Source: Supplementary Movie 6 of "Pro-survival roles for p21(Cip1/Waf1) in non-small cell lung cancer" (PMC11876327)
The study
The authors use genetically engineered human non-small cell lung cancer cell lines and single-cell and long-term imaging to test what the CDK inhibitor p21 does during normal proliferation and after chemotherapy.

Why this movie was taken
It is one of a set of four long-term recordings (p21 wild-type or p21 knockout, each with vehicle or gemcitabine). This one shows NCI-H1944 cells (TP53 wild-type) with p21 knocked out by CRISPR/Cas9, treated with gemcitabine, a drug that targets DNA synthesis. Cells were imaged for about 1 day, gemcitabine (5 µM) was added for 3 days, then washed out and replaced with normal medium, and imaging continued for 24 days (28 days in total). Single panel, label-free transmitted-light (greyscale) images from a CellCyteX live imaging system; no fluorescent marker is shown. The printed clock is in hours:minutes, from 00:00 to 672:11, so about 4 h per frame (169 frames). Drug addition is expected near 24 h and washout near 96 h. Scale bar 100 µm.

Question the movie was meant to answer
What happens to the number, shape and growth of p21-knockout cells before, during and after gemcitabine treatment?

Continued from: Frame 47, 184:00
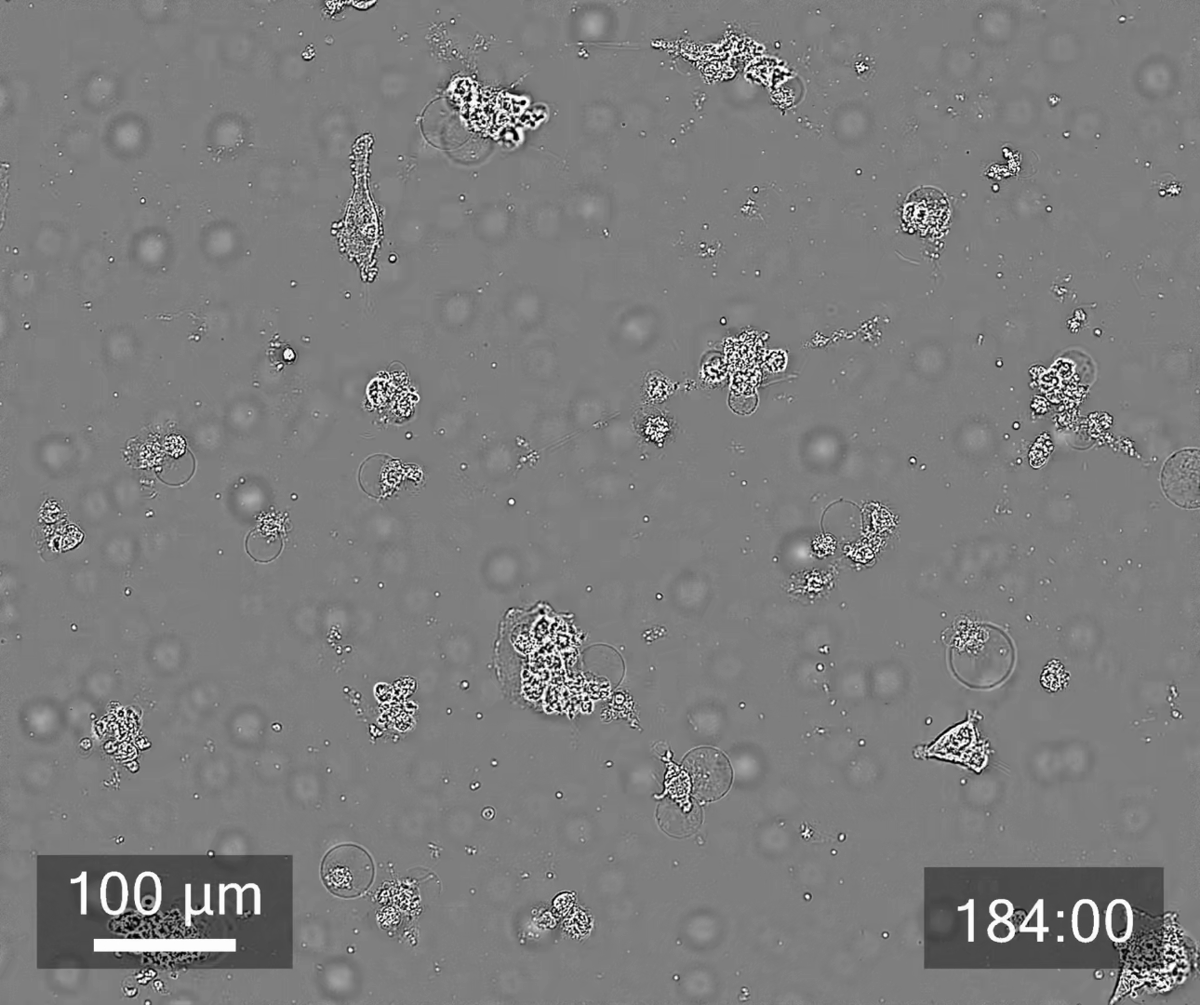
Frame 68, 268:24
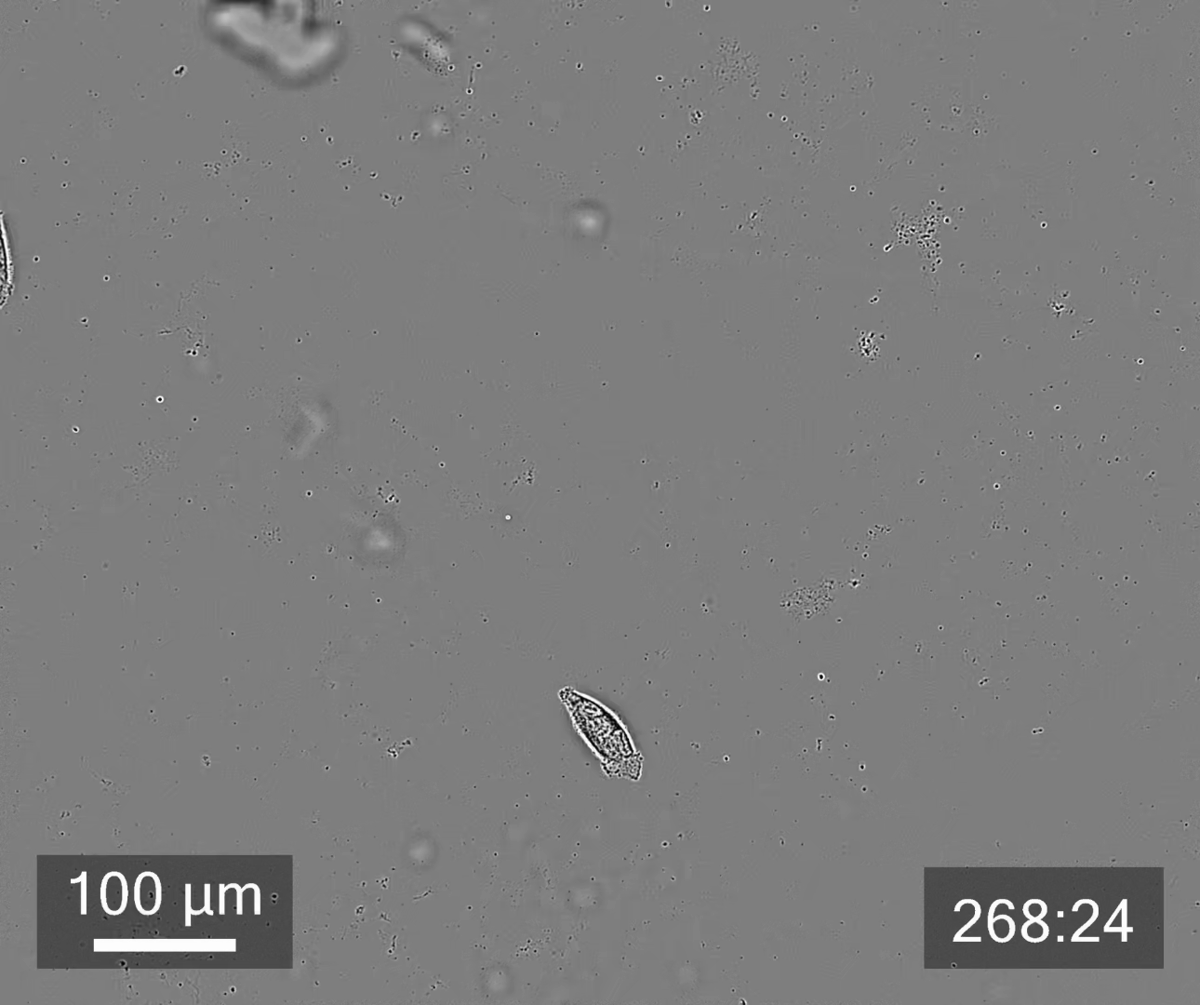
The p21-knockout population is now nearly extinct: after a probable second medium exchange, one complete attached cell and part of another at the left edge remain in view. Static remnants, some with balloons, persist until 264:37 and then vanish by 268:24, so this clearance is mechanical, as at the earlier wash.

Before it, the last survivors crawl without dividing. The upper-left spindle reorients by 212:00, contracts to a body trailing threads by 224:00, and by 228:00 is lobulated beside a clear balloon that then enlarges. Its death about 130 h after expected washout shows that prolonged motility does not mean recovery. The lower-right triangular cell, carrying lobulated debris, compacts by 200:00, spreads again by 204:00 and elongates by 212:00; at 228:00 it trails a long tail, and by 236:00 it reaches the clump at the lower right edge and can no longer be told apart from it. Another cell is first seen at the left edge at 232:00 and stays partly in view.

The fan-edged cell keeps remodelling its lamella around an adherent debris clump, which it probably drags as it crawls. The remaining spindle, near the clump's last site, may be this cell stripped of debris. Its persistence fits a damaged, non-dividing state, perhaps p21-independent arrest.

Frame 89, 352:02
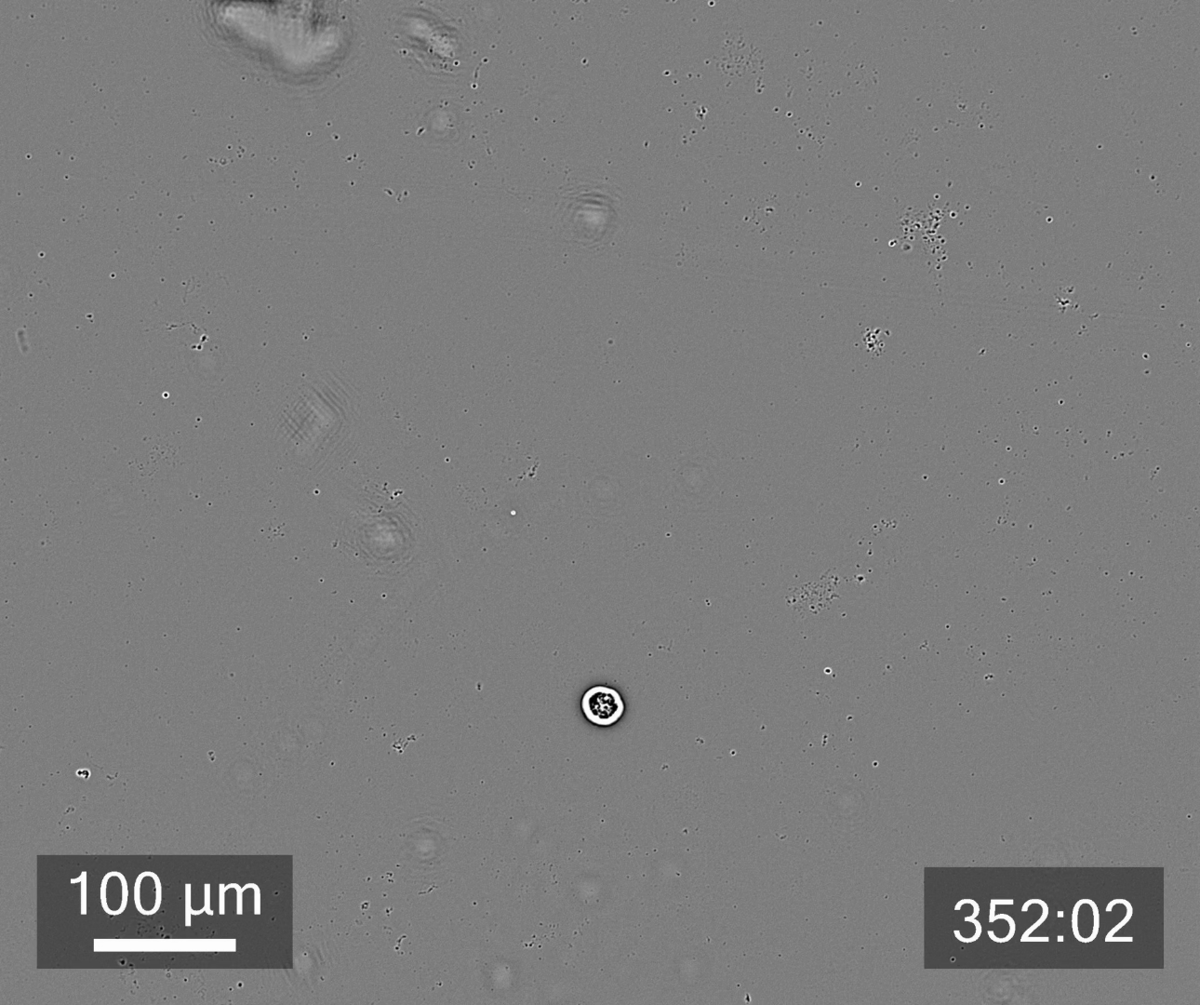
The last complete p21-knockout cell in view stays motile for a while, then rounds up and does not respread. By 272:18 the spindle has crawled about 60 µm and become triangular with a broad ruffled edge; by 276:16 it has moved back about as far and is still spread. By 280:12, about 184 h after expected washout, it has drawn into a refractile body trailing fine fibres, probably retraction fibres. Beaded protrusions then appear on changing sides until about 308:06, while the body shifts another 40 µm or so. Moving and changing protrusions need working actomyosin, so the cell was probably still alive here, although the beads could also be apoptotic blebs.

From 312:05 a smooth round body about 30 µm across stays nearly in place to 352:02, changing outline only slightly. Rounding for some 70 h without daughters argues against normal mitosis and favours death, though a non-spreading living cell cannot be excluded. The earlier p21-independent arrest reading therefore described at most a temporary state.

The cell at the left edge has left view by 276:16. A thin beaded structure there at 312:05 may be its retraction fibre or debris. No colony grows or migrates in, even with abundant free substrate and long drug withdrawal, so space is not what limits recovery.

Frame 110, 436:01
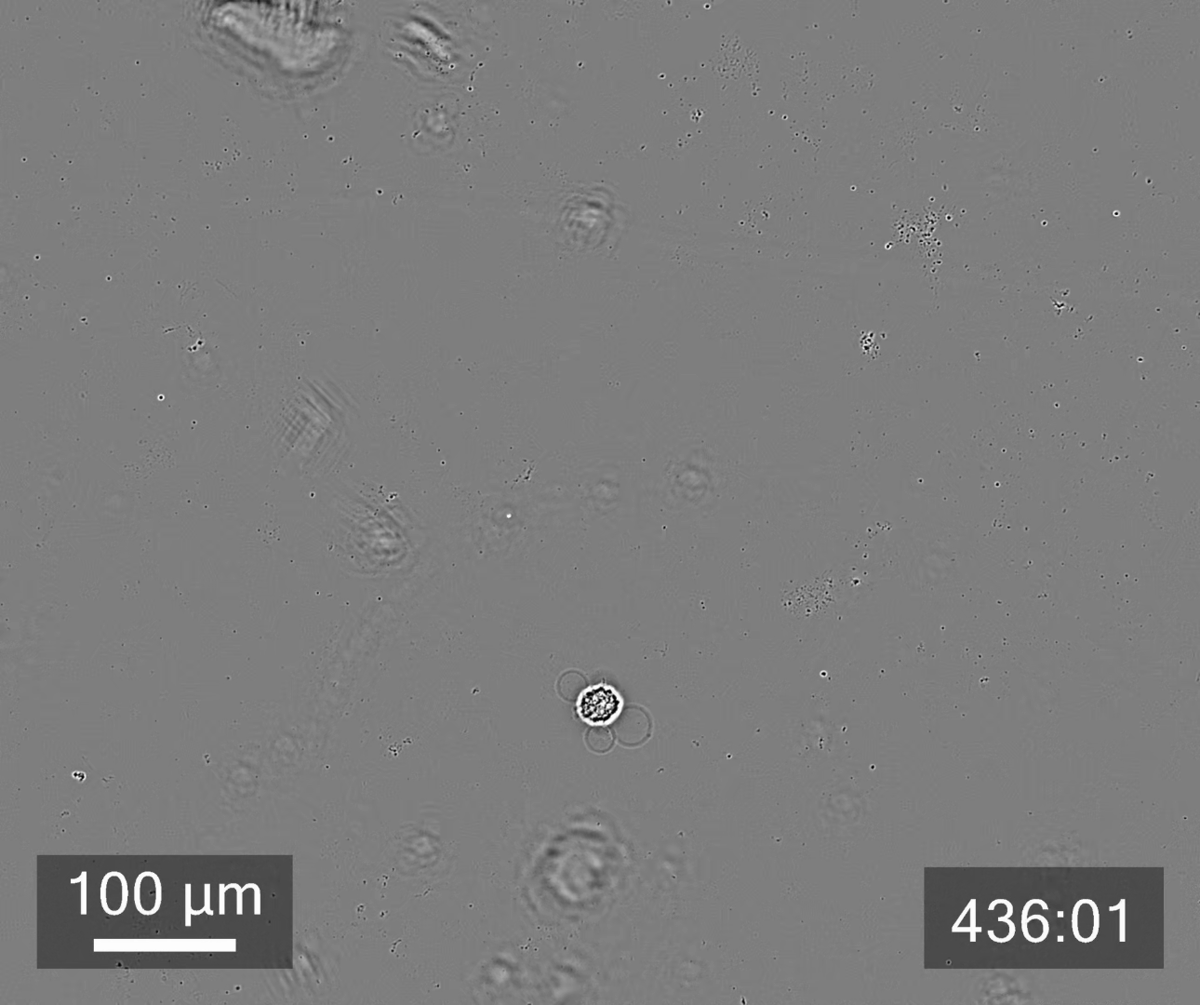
The last rounded p21-knockout cell almost certainly finishes dying here, which makes the living, non-spreading cell I left open at 352:02 unlikely. It has swollen slightly by 356:02, and by 360:02, about 264 h after expected washout, its interior is coarsely granular, its margin is knobbly and several thin-walled clear balloons have emerged. The balloons then part ways: the largest grows steadily, from about 15 µm across at 364:01 to about 25 µm by 436:01, another also enlarges, and one shrinks until it is gone by about 432 h. Meanwhile the body neither spreads nor divides.

This is probably secondary necrosis: as ATP and ion pumping fail, salt and water enter and lift membrane from a weakened cortex. Apoptotic and healthy blebs usually retract or detach within minutes to hours, so balloons that hold their places and swell or shrink slowly over some 70 h suggest a passive remnant. Without a viability dye, the moment of death remains uncertain.

No attached, spreading cell or colony appears on the bare substrate; the new blurred patches lie out of focus and are not evidence of regrowth.

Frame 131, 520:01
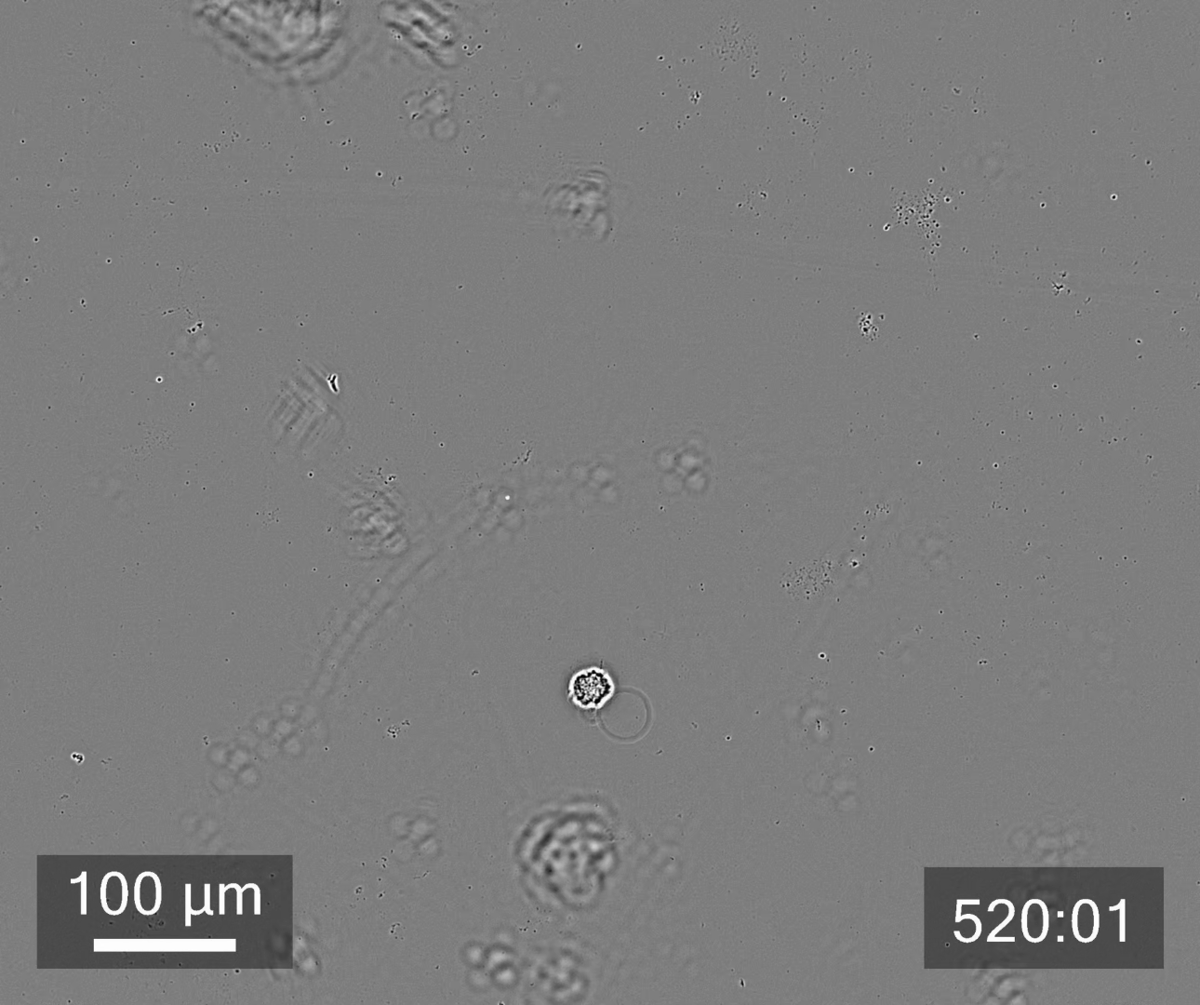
At least two p21-knockout cells survive outside this field, because they crawl in and out of it 360–416 h after expected washout. A round cell with beaded protrusions enters at the upper edge by 456:00, and at 468:00 a stretched cell lies at the same place. By 476:01 two cells are in view together: a fan-shaped one near the upper left corner and a spindle trailing a long tail. The first turns triangular, reaches the left edge by 480:01 and has left by 496:02. The spindle lengthens again by 488 h, contracts by 492:01, and is probably the cell that rounds by about 500 h, travels along the upper edge and leaves after about 512 h. Spreading, crawling and repeated rounding and extension need adhesions, actin turnover and ATP, so both cells are probably alive, and rounding with beads need not mean death. Local extinction here therefore does not mean the whole well is dead. Whether the two are sisters cannot be told, since both came from outside; no division or colony is seen, so survival is not yet regrowth.

The balloon-bearing remnant stays put as its smaller balloons shrink, one of them gone by 516–520 h, while the largest keeps growing. Slow leakage from the smaller balloons would fit better than sudden rupture, and supports the secondary-necrosis reading. The lobed patches become clearer but share one repeated defocus pattern, so they are not colonies.

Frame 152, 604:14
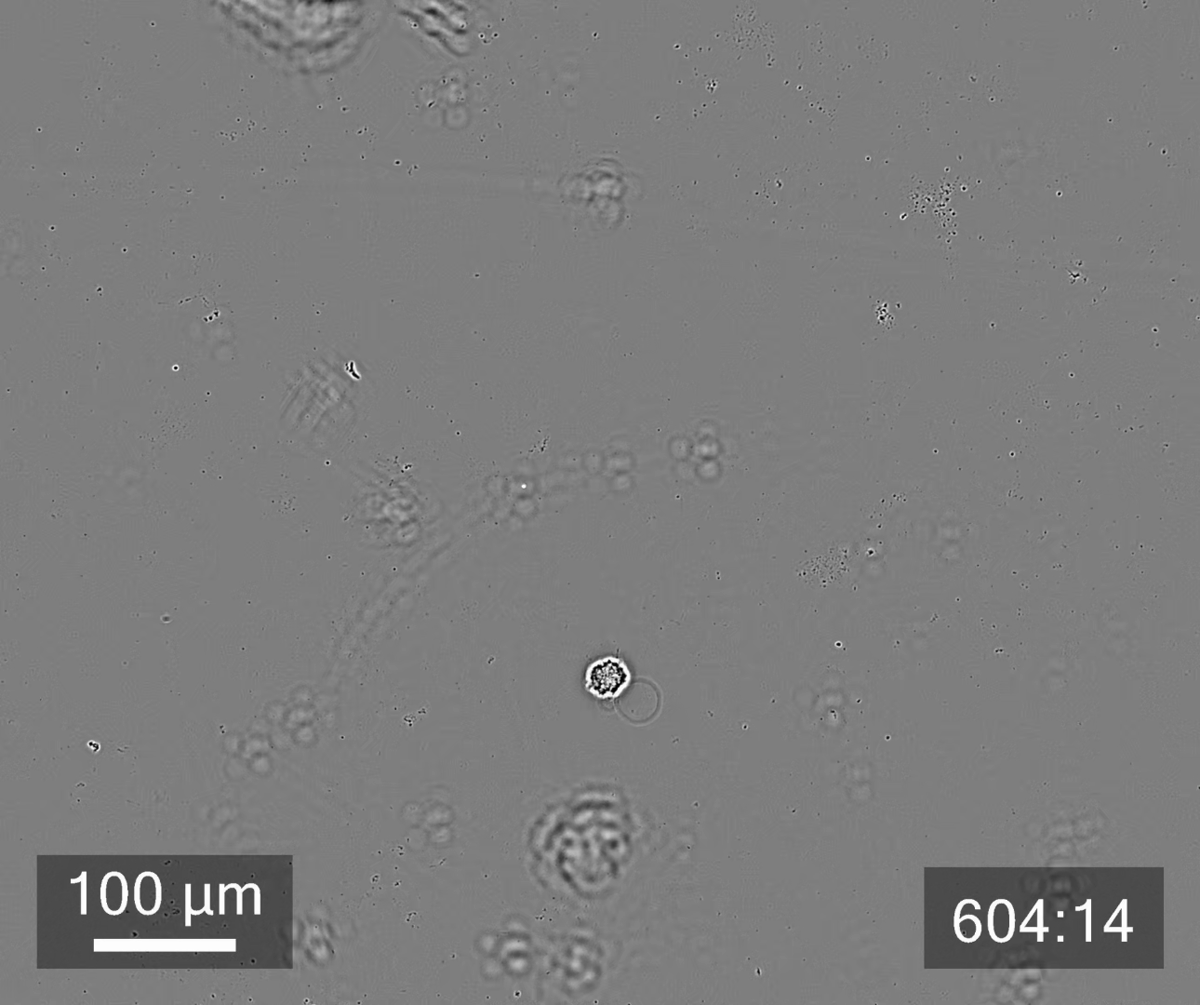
The p21-knockout population shows no recovery here: over another 84 h, to about 508 h (21 days) after the expected washout, no spread cell, rounded mitotic cell or daughter pair appears in this field. The untreated cells visibly filled gaps within a day, so even one cycling survivor here should have produced neighbours by now. The two motile cells that passed along the upper edge do not reappear, so their later fate, and whether they ever divided, is unknown.

The last remnant keeps its granular body, about 30 µm across, and a single clear balloon that shrinks by roughly a fifth, mostly after 556:02, while its faint neighbour fades. A living cell would be expected to respread, crawl or change its outline over this time, so slow deflation on an otherwise static body further supports a dead, passively attached husk. Nearby particle clusters also keep their arrangement, shifting only with the whole field. They are probably fragments stuck to the substrate, perhaps on matrix left where cells once adhered.

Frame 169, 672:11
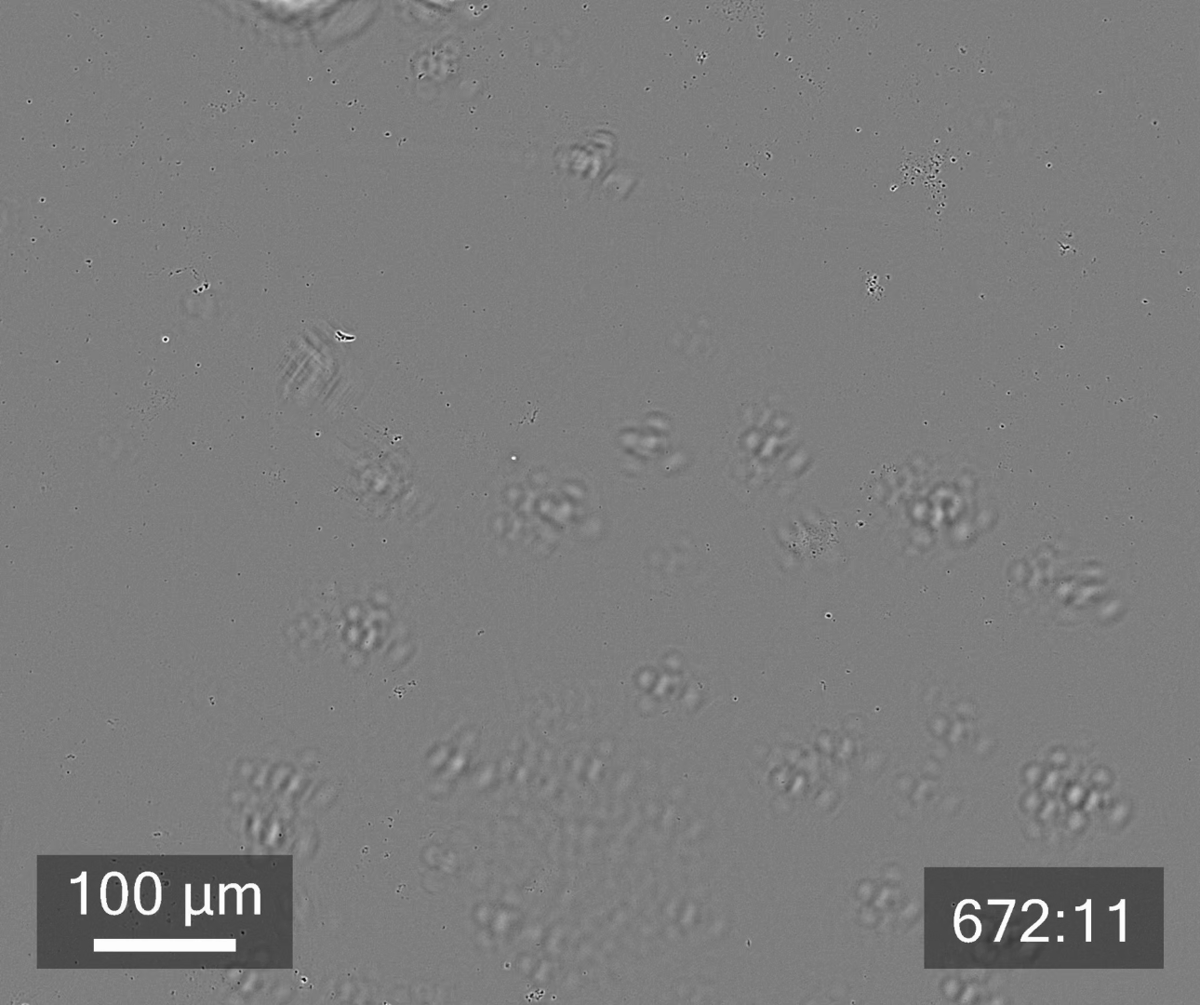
The p21-knockout population ends with no recognisable cell in this field, about 24 days after the expected gemcitabine washout. The last remnant keeps its place and granular body until 648:10, its balloon slowly deflating, then is gone by 652:12. Substrate-bound particle clusters keep their pattern across that gap, so this is the same area and the husk really left it. The defocused patches also rearrange in that interval, so a medium exchange or other handling probably dislodged it. Its loss fits a dead body held by weak residual adhesion, and does not mark a new death. The new lobed patches share a repeated defocus pattern and appear within 4 h, too abruptly to be colonies.

Across the movie, cells first proliferated, then flattened, died over days and left a few motile survivors that never visibly divided. In the wild-type gemcitabine recording, by contrast, cells also died but spread survivors remained and refilled the field, so loss of p21 probably removed a protective, durable arrest. One field cannot exclude survivors elsewhere.

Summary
Gemcitabine stalls replication forks. ATR-CHK1 can pause such cells without p21, but p53 can no longer use p21 to restrain CDKs and sustain arrest, although its pro-death targets should remain. These molecular steps are known from other work; the movie shows only cell shape and fate.

Untreated p21-knockout cells filled gaps over the first day. By 36 h, about 12 h after expected drug addition, they had flattened into a nearly continuous sheet, as vehicle-treated knockout cells also did, but round pairs became scarce. Lobulated, probably apoptotic cells accumulated from 44–52 h, the sheet broke into islands by 68 h, and loss of attached cells outpaced replacement by 84 h. Medium exchange before 100:34 removed loose dead cells, leaving roughly 60–70 cells and remnants. Drug removal did not rescue them: most spread cells collapsed by about 144 h, and only a few motile survivors remained at 184 h. The last resident cell crawled until about 276 h, rounded by 280:12 and ballooned by 360:02. Two other motile cells passed along the upper edge at about 456–512 h and left. The final husk left by 652:12.

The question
The movie answers this clearly for this field. Before treatment, spindle-shaped and polygonal cells increased in number (00:00 to about 24 h). During gemcitabine, they broadened, then many contracted, blebbed and detached (36:00, 68:00, 88:00), with no net regrowth evident. After washout, numbers fell from a sparse population (100:34) to a handful (184:00), then to one rounded body (352:02), two passing cells (476:01) and no recognisable cell (672:11). No clear division or colony appeared after washout.

The companion recordings point to p21. Vehicle-treated knockout cells grew to a dense layer and kept it. Wild-type cells given gemcitabine also died and thinned out, but spread survivors remained through about 384 h, and cells then refilled nearly the whole field by about 544 h. This fits p21 protecting damaged cells until some can resume growth. It is one field per condition, starting densities were not matched, the 4 h interval could miss mitoses, washing removes weakly attached cells, and survivors clearly existed outside the knockout field.

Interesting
1. Death continued long after drug removal, and some cells crawled for days before collapsing. Retained gemcitabine triphosphate, unrepaired forks or failed mitosis could explain this. I am confident of the delay, unsure of the cause. Denser imaging with PCNA, histone and caspase reporters, plus intracellular drug measurements, would separate these.

2. Some cells retracted and later respread: the upper-left spindle shortened by 168 h, re-extended by 184 h and was lobulated by 228 h, and a cell near the upper edge alternated between a beaded round body and a long-tailed spindle at 456–512 h. Contraction may therefore be a reversible stress state before any commitment to death. I am moderately sure, since identity across frames is inferred. Caspase and F-actin reporters, with ROCK or caspase inhibition, would test this.

3. Dead remnants kept thin-walled balloons for days. The last bore them from 360:02 until 648:10; its largest grew to at least 30 µm across over about 6 days and then slowly deflated. This suggests secondary necrosis without phagocytic clearance, with residual adhesions holding husks that could inflate survivor counts. I am fairly sure of necrosis, less of its mechanism. Propidium iodide and annexin V would test viability; a NINJ1 knockout could test whether membrane rupture is affected.

